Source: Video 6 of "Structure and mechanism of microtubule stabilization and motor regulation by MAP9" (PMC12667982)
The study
The authors use purified proteins to examine how MAP9 binds microtubules and whether it affects the motors that walk on them (kinesins and dynein). They combine cryo-EM, simulations and single-molecule fluorescence assays, with some work in cultured neurons.

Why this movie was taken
It is part of the tests of MAP9-MTBD, a shortened human MAP9 that keeps the microtubule-binding domain but lacks most of the projection domain. This is a cell-free assay. Full-length human KIF1A (kinesin-3), labelled with the far-red dye LD655, is the only thing imaged (one colour, shown in grey), by TIRF microscopy with ATP. Microtubules are fixed to the glass and, like MAP9-MTBD, are not shown in a channel of their own. Three panels, left to right: KIF1A alone; KIF1A + 280 nM MAP9-MTBD; KIF1A + 560 nM MAP9-MTBD. Images were taken every 200 ms; the printed clock runs from 00:00 to 01:39 (min:s). Scale bars 10 µm.

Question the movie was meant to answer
Does MAP9-MTBD change the binding and movement of KIF1A on microtubules, and does this depend on its concentration?

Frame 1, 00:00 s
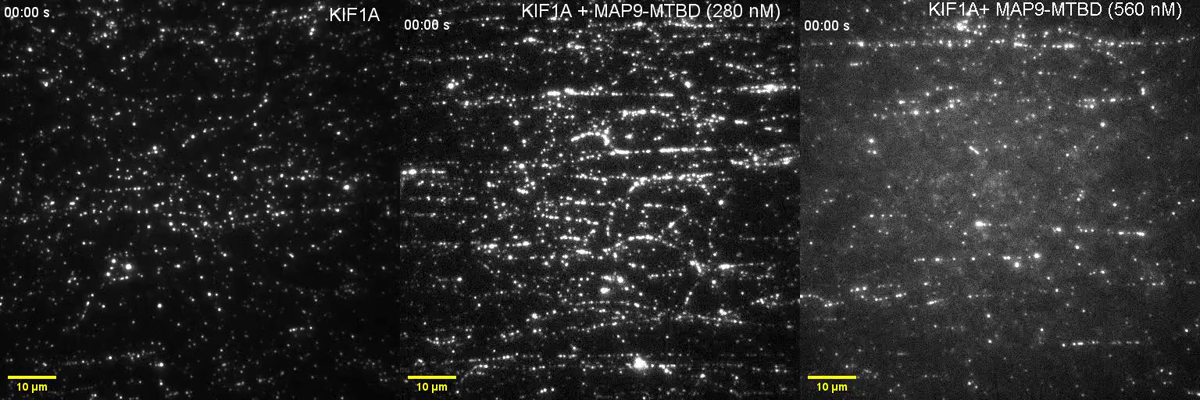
KIF1A, a dimerizing kinesin-3, uses ATP to walk toward microtubule plus ends. In other work, its lysine-rich K-loop grips the acidic tubulin tails, supporting very long runs (PMC11219953), while the full-length motor can fold into an autoinhibited form (PMC2661964). Here it moves on unseen, glass-fixed microtubules that MAP9-MTBD may also coat. Because this fragment keeps the microtubule-binding domain but lacks most of the projection domain, the assay asks whether lattice binding alone blocks, tolerates or promotes KIF1A binding and stepping.

At time zero KIF1A is already bound in all three conditions. Alone, it sits mostly as separate spots, some strung in rows that trace microtubules and others scattered, probably stuck to glass. With 280 nM MAP9-MTBD, motors crowd the filaments, merging into near-continuous stretches on straight and curved microtubules, so this dose is clearly compatible with binding. At 560 nM, fewer motors mark fewer tracks over a brighter haze, which could be unbound motor or different display scaling. The number of marked tracks differs strongly between fields, and resolvable spots per length of track are close, roughly three per 10 µm in each. The crowding at 280 nM may therefore reflect mainly more microtubule in view, although merged spots are undercounted there. A single frame cannot separate walking motors from stalled ones.

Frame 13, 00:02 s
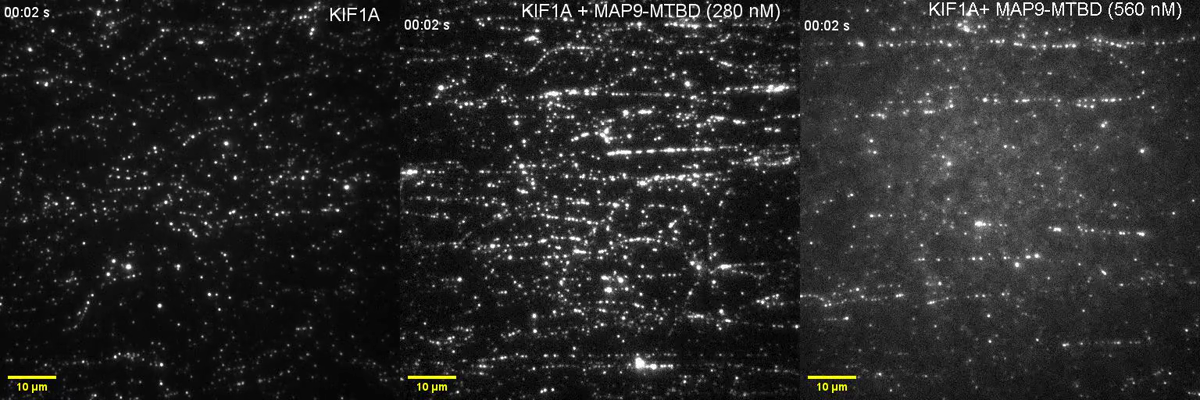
KIF1A is already walking in all three conditions over these two seconds, while many other motors stay put. With 560 nM MAP9-MTBD, a bright group lands on one upper microtubule at about 1 s and advances along it at 1-1.5 µm/s, and a compact group farther along the same track spreads into a longer file. These speeds fit the roughly 1-2 µm/s reported for KIF1A in other work (PMC9871336, PMC11219953). A short rod-like signal vanishes within half a second, consistent with fast detachment or an aggregate drifting away. Several bright spots stay fixed, probably stalled, clustered or glass-bound motors. The lattice under this higher MAP dose therefore still permits landing and stepping.

At 280 nM, many motors stream along the dense tracks, and motors on any one microtubule mostly head the same way, as expected for a plus-end-directed motor. KIF1A alone also walks: dozens of its spots glide along rows and curves, among many static scattered spots, so stepping does not depend on the MAP. The haze at 560 nM changes from frame to frame, which favours unbound motor in solution as one contributor.

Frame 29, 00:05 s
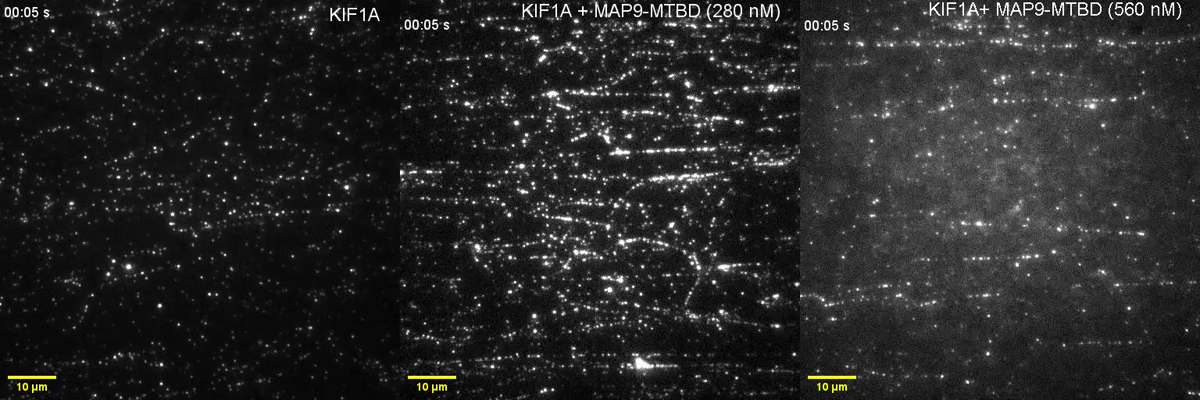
KIF1A keeps walking and exchanging on the microtubules in all three conditions, with mobile and arrested motors side by side. At 280 nM MAP9-MTBD, a curved microtubule, only patchily marked at 2 s, becomes a near-continuous file of motors by 5 s, while a bright group at the left edge thins. Single motors can be followed along this curve at about 1 µm/s, but three seconds of walking could not fill its whole length, so others must have landed along it. MAP9-MTBD at this dose therefore leaves sites for new motors.

At 560 nM, the group that landed on an upper microtubule at 1 s keeps advancing, slowing to below 1 µm/s. One bright cluster holds its place on a lower microtubule while the smaller spots flanking it rearrange, as expected if motors pass or turn over around a stalled group. It also becomes less intense, through departure or bleaching. Near 3 s two bright signals appear away from the dense tracks: one soon leaves, the other stays put but dims, suggesting attachment without stepping.

KIF1A alone carries steady one-way traffic along straight and curved tracks at up to about 1 µm/s. Walking thus persists even at 560 nM, without any need for the MAP.

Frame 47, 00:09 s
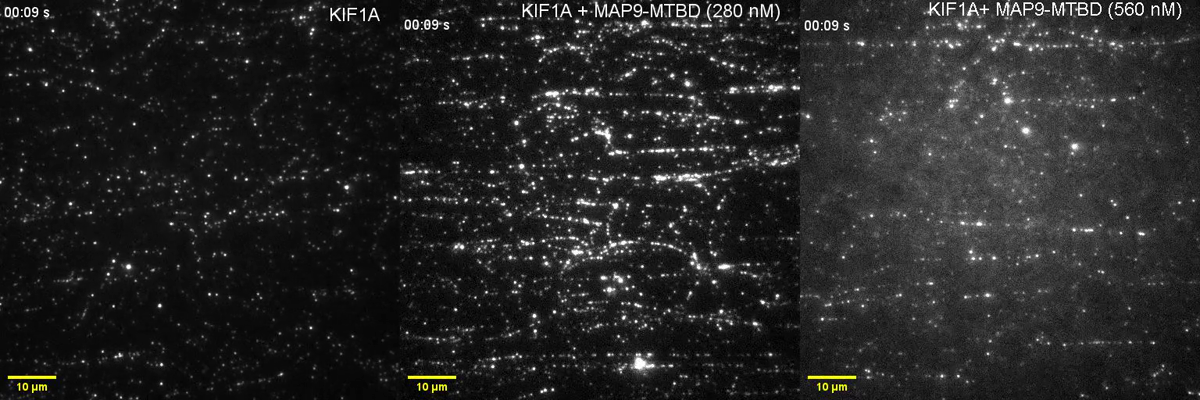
KIF1A keeps loading onto and clearing from individual tracks, so even at 560 nM MAP9-MTBD the lattice remains accessible. By about 8 s at this dose, a compact group of motors appears on a lower microtubule where only sparse, weaker spots had been, then spreads slightly along it, consistent with landing followed by stepping. A bright cluster farther along the same track keeps its position throughout, so mobile and arrested motors share one filament. On an upper microtubule, the bright group conspicuous at 7-9 s is the one that landed at 1 s: it is still moving forward, by about 2.5 µm in this interval.

Two much brighter signals appear away from the obvious dense files near 8-9 s. Their abrupt arrival suggests multi-motor clusters or aggregates landing from solution rather than single walking dimers.

At 280 nM, the descending curved stretch that filled by 5 s largely empties while the adjoining arch becomes more continuously decorated. Single motors can be followed along both at about 1 µm/s, so walking traffic carries much of this shift. KIF1A alone loses some spots, through departure, bleaching or both, but those that remain on tracks keep walking.

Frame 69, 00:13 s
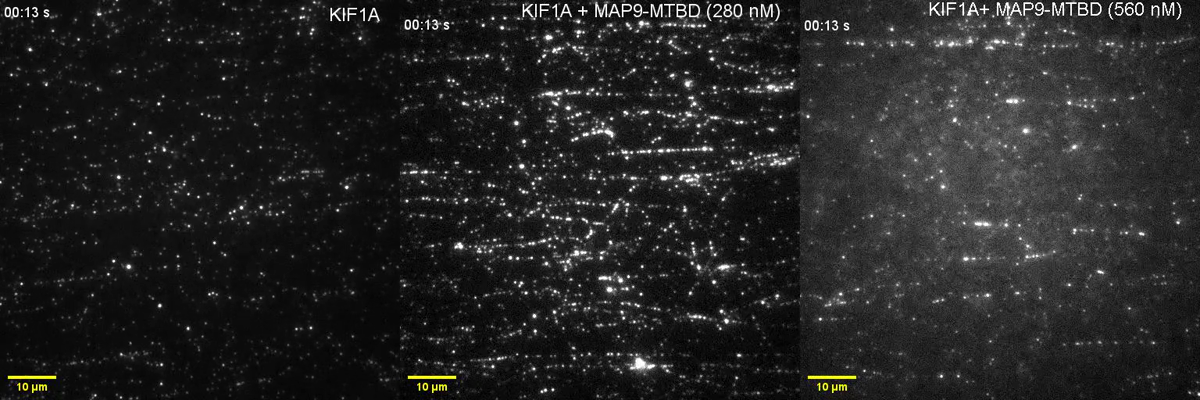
A microtubule with 280 nM MAP9-MTBD seems to give way under its motors. Its arch, crowded with KIF1A walking at about 1 µm/s, parts near the middle between two successive images at 9.6 s: the farther half drops by about 1 µm, straightens and dims. At 13.0 s the nearer half fades just as abruptly. Motors that vanish together cannot have walked off or detached one by one, so the bent filament probably broke or came loose and its pieces moved out of the TIRF field.

KIF1A keeps turning over on the 560 nM lattice. On a mid-field microtubule, motors collect beside a spot that holds its position, and a second persistent spot appears nearby by about 11-12 s, suggesting pausing or repeated landing there. On the track below, a compact bright group forms around 12-13 s and quickly gives way to a longer, sparser file, as expected if motors walk apart, though exchange could contribute. The group that walked along the upper microtubule comes nearly to rest, joined by new arrivals, and resolves into a short row of spots. The two off-track signals stay put and dim, supporting stuck aggregates that bleach or shed motors.

KIF1A alone still walks, with one spot covering a track at about 1.5 µm/s from 11 s.

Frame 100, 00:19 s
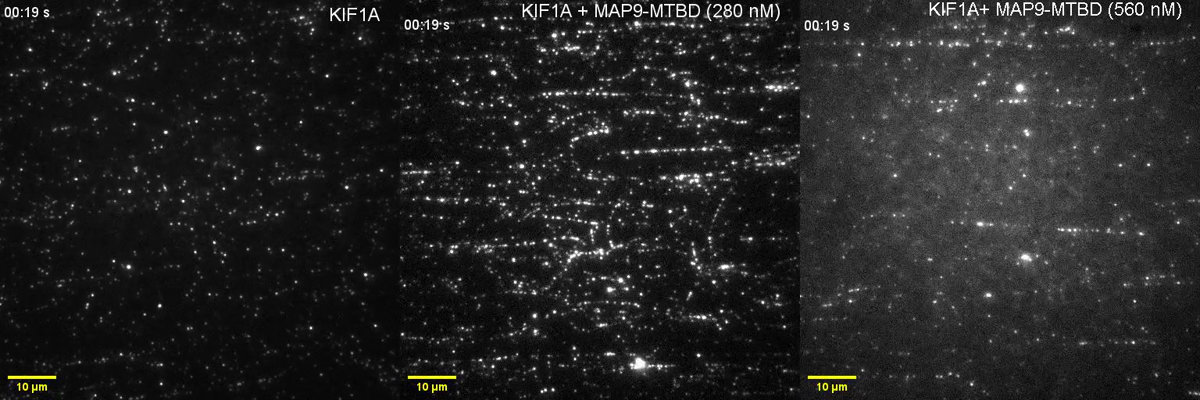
KIF1A keeps landing on the 560 nM MAP9-MTBD lattice, and the added motors spread over more than one track. On an upper microtubule, motors join both sides of a group that largely holds its place, forming a longer, broken file. An oblique path above it becomes marked by a string of spots around 16-18 s, then thins by 19 s, so it was occupied only briefly. In mid-field, one compact group shrinks mostly to its persistent spot while a file farther along gains motors. Walking and fresh landing could both contribute.

A very bright signal arrives beside the upper track at about 16 s and stays, probably an aggregate. Another lands on a lower track at 19 s. One older off-track signal becomes a doublet, so new arrivals, not just bleaching or loss, affect these stuck spots.

At 280 nM, the descending curved stretch is redecorated by motors that can be followed walking along it, so its earlier emptying was reversible. On a long straight track, a bright spot walks about 20 µm between 5 and 20 s, at about 1.4 µm/s, before it stops. KIF1A alone walks at similar speeds, one spot completing a 9 µm run at 0.9 µm/s.

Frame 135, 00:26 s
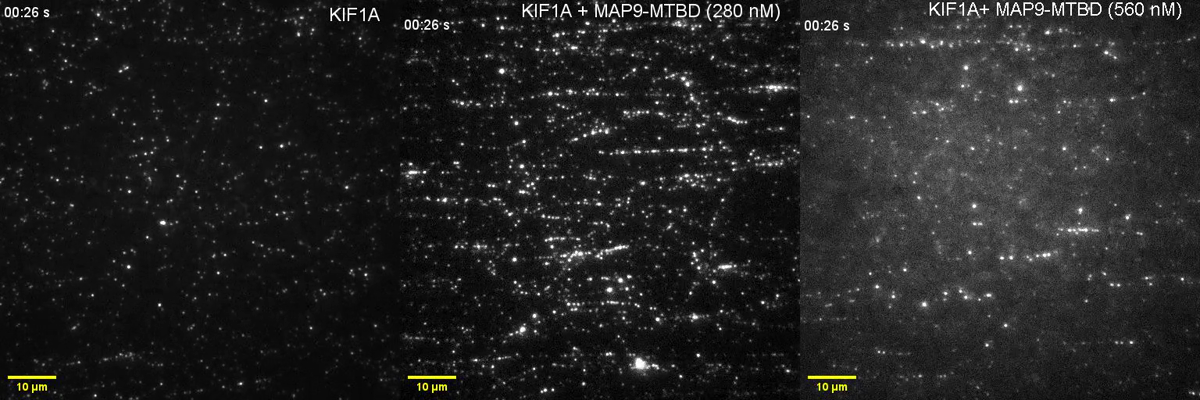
KIF1A now gives a clear sign of bright motor groups walking on microtubules exposed to 560 nM MAP9-MTBD. Two bright clusters arrive by 22 s, on neighbouring tracks. One shifts steadily about 4 µm along its oblique microtubule in 4 s while loosening into a string of spots, then stops. That is roughly 1 µm/s, near KIF1A speeds reported elsewhere, and suggests many motors landing together, then spreading as individuals step or pause. The other keeps its brightest point while a file lengthens around it, probably mixing paused motors with new traffic. A third bright signal beside it stays put and dims, as expected for a stuck aggregate.

The bright signal from 19 s lies on the same oblique track. It walks about 3 µm in the same direction, at first near 1.3 µm/s, and halts by about 24 s, so its motors engaged the lattice before arresting.

At 280 nM the descending curve thins again while a short oblique track stays crowded, and on a long track near the bottom of the field a motor sets off at a steady 1 µm/s. KIF1A alone matches that pace on bare microtubules: one spot walks at about 1 µm/s throughout these seconds.

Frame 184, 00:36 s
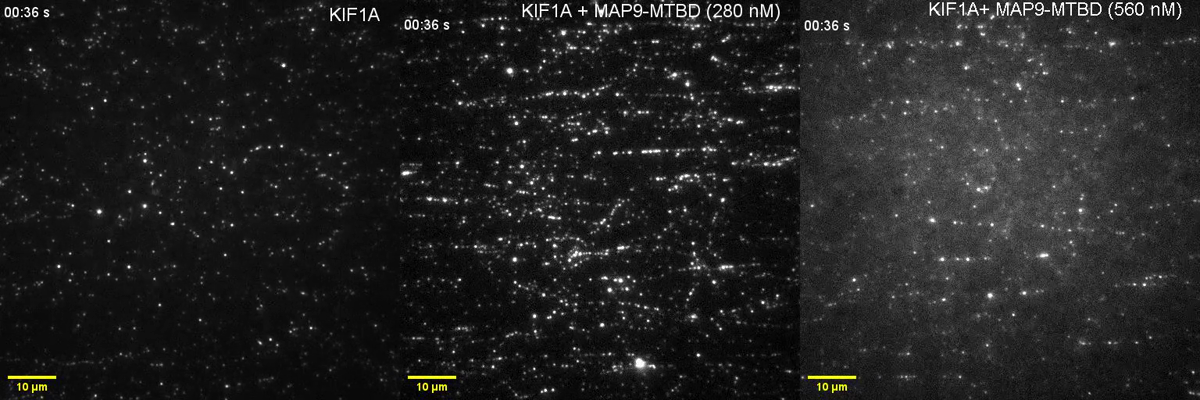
KIF1A again walks on microtubules with 560 nM MAP9-MTBD. On a lower track, a bright group present at 26 s advances about 8 µm by 33 s, an unbroken path at 1.1 µm/s, and then stops. It brightens as it stops, so further motors may have landed there. On the same path, another group holds its leading end for the whole 10 s while the file behind it thins, suggesting a long pause or a local obstacle.

The dense file farther along disperses by 30 s, while motors gradually mark a second microtubule crossing it. By 36 s a bright group and a string of spots occupy another, previously sparse track. The very bright signal landing at 28 s stays put and dims, as a stuck aggregate would. Brief diffuse clumps and a small arc are probably motor aggregates or loose filaments near the glass.

At 280 nM, one long straight microtubule stays crowded with both walking and parked motors. KIF1A alone is dimmer and has fewer spots than at the start, but its motors still make runs of 8 µm or more at about 1 µm/s.

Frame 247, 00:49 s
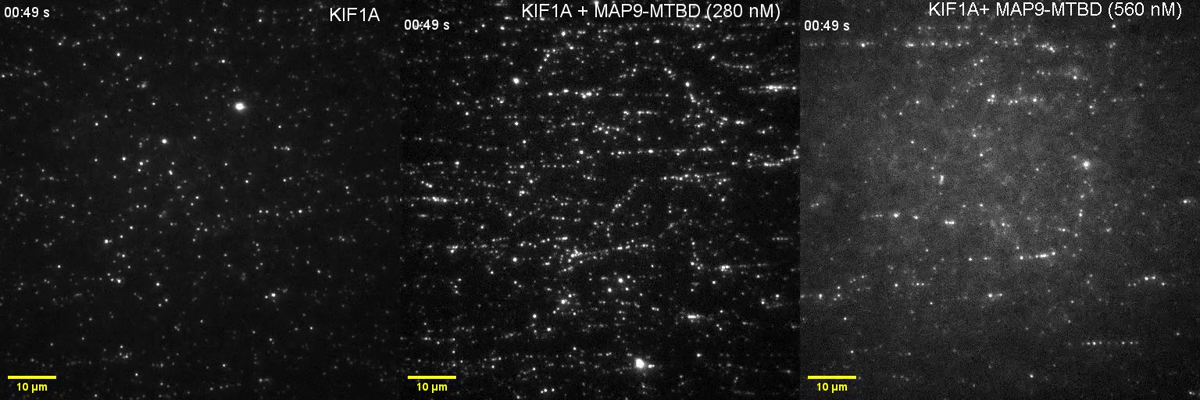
KIF1A alone now acquires a very bright signal by 47 s, and it stays put to 49 s. With no MAP present, this suggests that motor clusters or aggregates can form and land without MAP9-MTBD, so similar bright arrivals at 560 nM need not be a MAP effect.

At 560 nM, a bright group that lands at about 41 s walks 7 µm along a lower microtubule, starting near 1.5 µm/s, slowing steadily and halting at 48 s. Behind it on the same microtubule, a dense group keeps its place for all 13 s, so some motors pause very long or are repeatedly replaced at one site, while motors intermittently mark the curved part of the path. On an upper microtubule, motors gather from a compact group near 42 s into a file several micrometres long by 47-49 s, which fits landing plus spreading by stepping. Two bright off-file arrivals from 38 s stay put: one is lost after about 42 s, the other dims.

At 280 nM, a long oblique microtubule fills by 40-45 s, then thins, while the straight track that was crowded at 36 s becomes sparser. Walking is steady there, with one 21 µm run at 1.4 µm/s ending at 47 s, and KIF1A alone also completes a 9 µm run.

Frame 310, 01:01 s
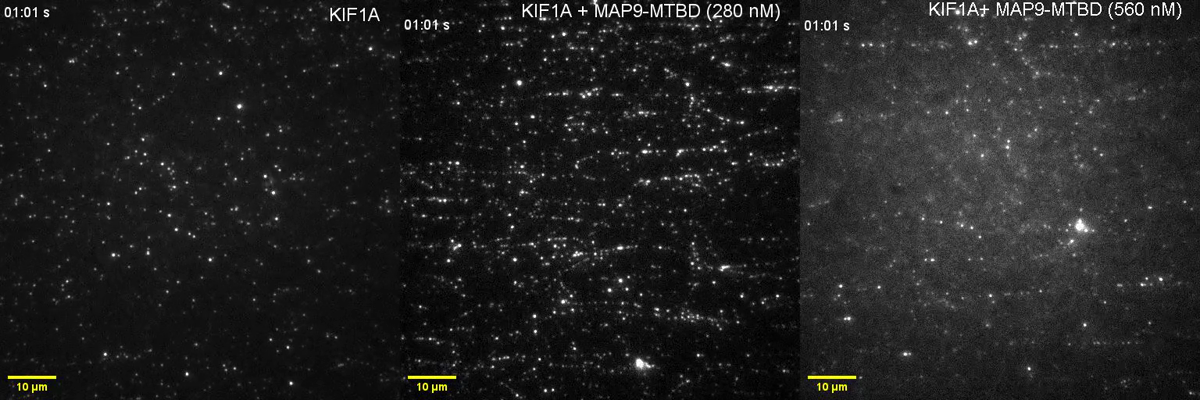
KIF1A at 560 nM MAP9-MTBD keeps replacing the motors on its tracks, and even long-held sites eventually clear. The dense group that stayed put through 49 s narrows to a compact core by about 51-55 s, then largely disappears. One spot creeps about 2-3 µm away from it, so resumed walking explains part of the loss; detachment or bleaching could explain the rest. On a nearby track, a tight group becomes a longer file shifted along the microtubule by 51 s and is gone by 53 s; its rear spots fit walking at 1-2 µm/s, but its front would need a faster speed, so some motors probably landed fresh.

Two bright clusters seen at 51 s fade or vanish within about 2 s. Another, at 58-59 s, lands by the curved path and stays; by 61 s smaller spots surround it and lead off along that path, evidently motors on the lattice.

KIF1A alone has fewer spots but still supports long runs, one covering 14 µm at 0.7 µm/s by 61 s, and its bright aggregate stays fixed but dims. At 280 nM motors stay dense; one completes a run of more than 30 µm at 1 µm/s, and one oblique track fills around 53-57 s, then thins.

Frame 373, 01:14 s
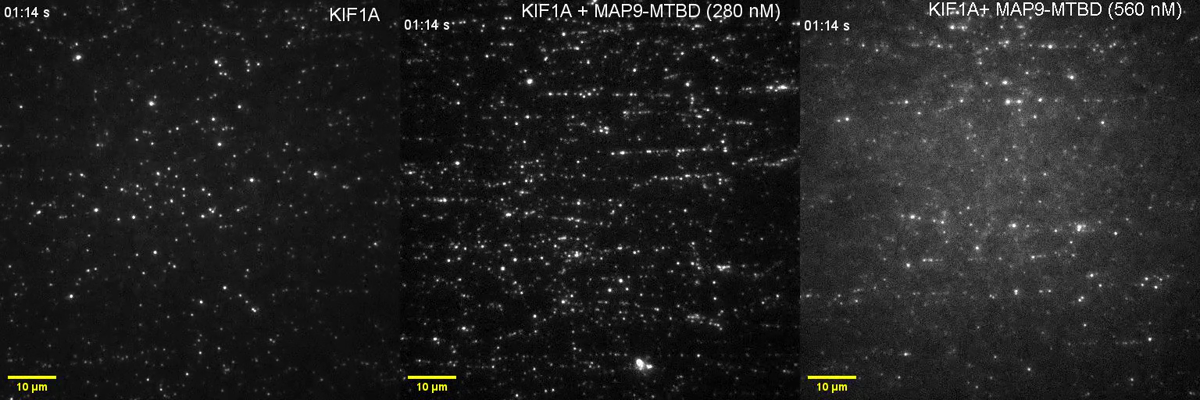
KIF1A at 560 nM MAP9-MTBD makes its longest clear run yet. A group that lands on an upper microtubule at 63 s walks about 15 µm along it by 74 s, at a mean near 1.3 µm/s. Motors also leave the bright cluster that landed by the curved path, which supports my reading that its surrounding spots were on the lattice: they move about 9 µm along that path by 67 s, at 1.3-1.4 µm/s, reaching the site where the dense group had been held. The cluster's core holds its place and dims through 74 s, probably a stuck aggregate losing dye signal by shedding or bleaching.

Elsewhere at this dose, motors briefly line an oblique path at 64 s. A roughly 9 µm file that marks the upper track at 66 s is mostly short-lived landings around the walking group, since most of it clears by 68 s. Two mid-field spots persist for several seconds, then one vanishes, as expected for finite pauses. By 74 s a lower track carries more motors, so landing continues.

At 280 nM, long files still form, and one motor walks 19 µm at 1.1 µm/s by 70 s. KIF1A alone equals this on a bare microtubule, with a 16 µm run at about 1 µm/s by 72 s.

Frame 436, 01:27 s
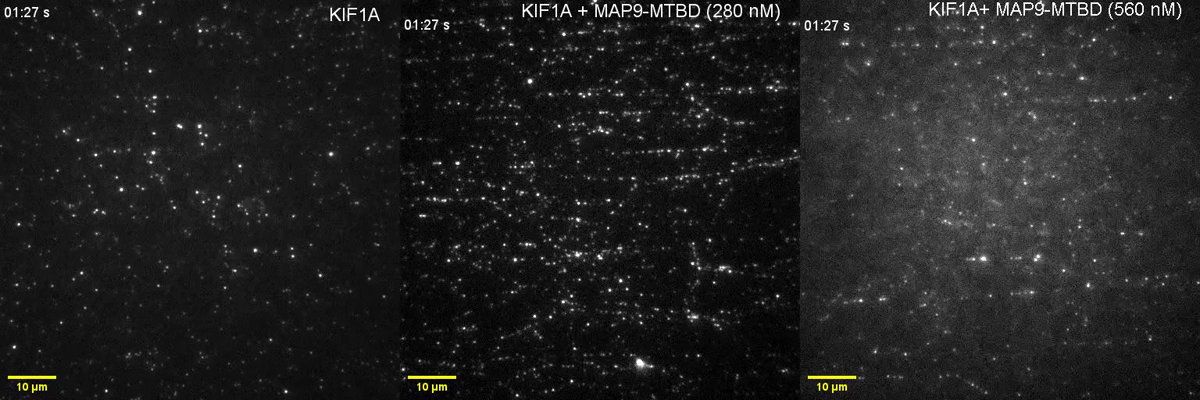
KIF1A keeps walking on the 560 nM MAP9-MTBD lattice. A compact group lands on the upper microtubule at 74 s, just behind the group that has walked there since 63 s, and advances about 2 µm every 2 s to 80 s while the two merge into a string of spots. The unbroken paths at about 1 µm/s show processive stepping rather than random relanding; the spread probably reflects differing pauses and speeds. Both come nearly to rest within the same few micrometres of track at about 79-82 s, perhaps at an obstacle, and the string thins by 84 s, through detachment or bleaching. A short group farther along at 87 s cannot be securely linked to it.

Arrested motors coexist with this traffic. A mid-field cluster holds its place throughout but dims, another disappears between 76 and 78 s, and one on a lower track persists from about 82 s. Long files appear on a lower track too far apart in time and space for walking at this speed, so fresh landings must contribute.

At 280 nM, motors still crowd straight and oblique tracks and walk along them. KIF1A alone keeps walking too, including a 9 µm run at 0.7 µm/s, although it now shows fewer than half of its starting spots.

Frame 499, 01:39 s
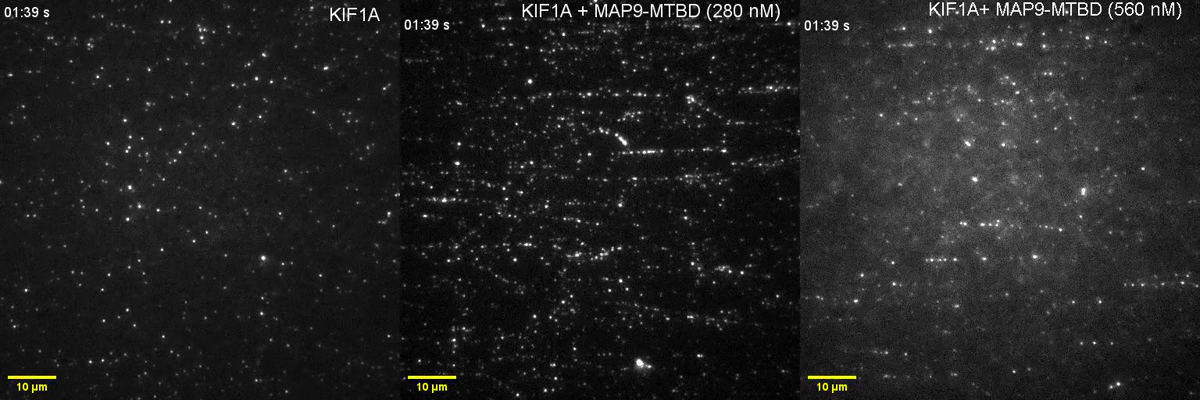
KIF1A is still landing on, walking along and leaving the 560 nM MAP9-MTBD lattice at the end, so a minute and a half with this MAP never shuts the tracks. From 90 to 99 s one group walks about 7 µm along a lower microtubule at 0.7 µm/s. From 95 to 99 s, motors build up on two neighbouring lower microtubules. One compact group lengthens while its rear stays put, and a parallel track becomes an interrupted file roughly 20 µm long, too extended for walking alone, so several landings must contribute. A very large aggregate arrives by 88 s and is gone by 93 s. At about 94 s a smaller bright cluster lands on a hooked microtubule and moves about 3 µm along it in 2-3 s.

At 280 nM, motors fill a short curved segment from 96 s and walk toward its tip, packing tightest where it nears a straight, occupied track, possibly slowing at a crossing or end. KIF1A alone gains another fixed, dimming aggregate and still walks, including a 13 µm run at 0.7 µm/s ending at 95 s.

Overall, KIF1A walks with or without MAP9-MTBD, at similar speeds. The dense look at 280 nM owes much to the larger microtubule length in that field, so recruitment is not established, while at 560 nM a smaller share of track-bound motors walks.

